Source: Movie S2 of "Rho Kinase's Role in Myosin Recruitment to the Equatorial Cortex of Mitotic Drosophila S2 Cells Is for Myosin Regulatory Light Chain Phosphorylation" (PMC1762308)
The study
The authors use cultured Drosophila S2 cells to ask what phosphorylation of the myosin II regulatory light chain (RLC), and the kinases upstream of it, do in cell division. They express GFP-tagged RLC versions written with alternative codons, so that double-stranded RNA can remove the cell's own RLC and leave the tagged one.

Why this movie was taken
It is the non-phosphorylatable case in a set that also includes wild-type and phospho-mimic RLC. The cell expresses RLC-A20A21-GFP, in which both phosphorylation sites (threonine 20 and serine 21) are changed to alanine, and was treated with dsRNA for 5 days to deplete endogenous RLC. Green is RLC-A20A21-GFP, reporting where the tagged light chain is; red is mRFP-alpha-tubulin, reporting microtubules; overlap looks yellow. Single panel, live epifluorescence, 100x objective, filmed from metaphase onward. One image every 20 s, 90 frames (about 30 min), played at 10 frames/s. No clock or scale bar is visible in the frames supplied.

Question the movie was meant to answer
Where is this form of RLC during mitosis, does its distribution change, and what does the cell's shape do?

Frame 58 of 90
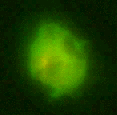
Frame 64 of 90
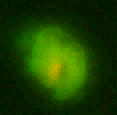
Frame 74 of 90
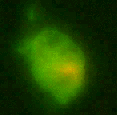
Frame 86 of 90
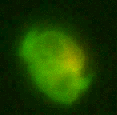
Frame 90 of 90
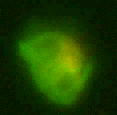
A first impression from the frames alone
The nucleus-like oval may be a large fluid compartment trapped when a ruffle folded back. Seen: a thin flap crosses a notch and encloses a dim area (56-59). The flap merges with the cell and the flank smooths (about 62-64), yet a dim pocket stays beneath the margin. It slides toward the broad-lobed pole, is a clear dark oval by 74-79, then widens and softens (82-90). Inference: ruffle closure followed by rounding of a cavity that excludes both RLC and tubulin is the sequence expected of macropinocytosis, an explanation the notes do not consider. It would give a false binucleate appearance at the end. Thin cytoplasm, an organelle cluster or a displaced nucleus remain possible.

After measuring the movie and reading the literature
Travelling dark pocket real; swallowed fluid not shown
In one fly cell that failed to divide, a dim patch at the cell edge can be followed as it slides round and comes to look like a second nucleus, but no test available here shows whether it is a sealed bubble of swallowed fluid, a thin part of the cell or a real nucleus.

First, what is missing: the tests that would decide this (a fluid label, a DNA label, a membrane label, a z-stack) cannot be run on this file, and there is one event in one cell.

The cell expresses only non-phosphorylatable myosin light chain, fails to divide and ruffles vigorously. The first reader proposed that a ruffle folded back over a notch and trapped fluid, making a false second nucleus.

Part of this holds. A dim patch on the upper-right flank can be followed from frame 57 to 80, ending within about 3 px of the same place in all 27 analysis settings. It is darker than other parts of the cell at equal distance from the edge. A brighter flap lies outside it at frames 54-59. A clear oval stands near the upper pole at 74-80 and fades by 86-90.

The reforming nuclei seem to be elsewhere. Two central ovals become one resolved minimum at frames 52-57, while the patch is tracked separately at 53-57. This favours the suspicion that two dark ovals need not mean two nuclei. But the merged oval nearly vanishes at 70-73, so which oval is which afterwards is not secure.

The closure story is weaker. The same flank was already dim at 28-34, roughly seven to nine minutes before the flap. During 60-74, when a sealed cavity should be ringed by cytoplasm, the outer rim is at or near its null level and the profile is a shelf. The patch's brightness hardly changes from 56 to 90. This suits a thin sector carried round with the cell contents.

Several measurements go against that reading. At 40-52 the flank is not dim in red, so the link to the early dim sector is uncertain. A rim is present at 76-80 and 88-90, so something discrete may be there by then. A nucleus rising into that place is possible too: the oval overlaps the other one in size and contrast, and colour does not separate them.

None of the four other movies repeats it, although none is a matched control.

The paper reports ruffling in about two-thirds of such cells. Its stills stop before this event, and its binucleate count used DAPI, so it is not threatened. Ruffle closure is known in macrophages, where apparent closures can collapse; large macropinosomes occur in fly haemocytes; fluid uptake in S2R+ cells has been described as Rac1-independent pinocytosis.

Verdict: a real travelling dim patch, identity unresolved.

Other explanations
Daughter nucleus, about 25%. For: C ends with a size and contrast overlapping N (half-depth area 99-135 against 109-185 px) in a condition where about a quarter of fixed cells are binucleate; the tubulin focus lies between the two ovals. Against: A and B run into N, and C is tracked apart from them at 53-57; a vacuole reading, though, leaves both nuclei stacked or fused in N, which is not shown. A nucleus that moved out of focus and rose at the pole later would escape this movie.
Fluid compartment enclosed by a ruffle (macropinosome or extracellular pocket), about 22%. For: flap across the pocket at 54-59; C separate from the nuclear tracks; late oval with a rim; micrometre-sized macropinosomes in fly haemocytes. Against: flank already dim at 28-34; no sealing resolved at 60-74; constant level; no fluid marker.
Organelle cluster or other inclusion, about 13%. Not tested.
Colour cannot separate these: N, the nucleus-like reference, loses red and green alike at 84-90 (red 0.14-0.20, green 0.15-0.16), and so does C at 74-76 (red 0.13-0.15, green 0.13-0.16); at 78-80 C loses more green than red, and at 86-90 only green.

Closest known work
Nearest: PMC1762308 (opened, source): same cell, ruffling and cytokinesis failure; no pocket or late oval discussed in the passages read.
PMC8355319 (opened at passages): macrophage ruffles fold or collide to seal macropinosomes, and under a PI3K inhibitor ruffles look closed but collapse back. Same: flap then round cavity. Differs: cell type, 3D membrane label. It shows why an apparent closure in one plane is not proof.
PMC5962816 (opened at passages): dextran-filled macropinosomes in fly embryo haemocytes, about 90% 1-4 micrometres wide; says, citing Gupta 2009, that S2 cells make macropinosomes at high density. Differs: fluid label, not dividing.
PMC2728541 (opened at passages; that cited paper): fluid uptake in related S2R+ cells as a constitutive, Rac1-independent pinocytic pathway, so precedent in this line is weaker than the citation suggests.
Left as new: only the possible case of such a pocket mimicking a nucleus in a cell failing division, and it is unproven. Searches gave no matching case; they cover openly licensed titles and abstracts only.

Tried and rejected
Backward automated tracking of C before frame 53 fell onto the outline, so earlier positions are hand-placed. Separating nucleus, fluid and thin cytoplasm by red/green ratio failed because N showed no distinctive ratio. Half-depth area was too noisy to test rounding. Automated minima lists found C only intermittently near the edge. Extra minima near (53,54) and (42,57) after frame 84 were too shallow (0.06-0.08) to call a third body. No size in micrometres is given because the figure crop could not be matched to the movie.

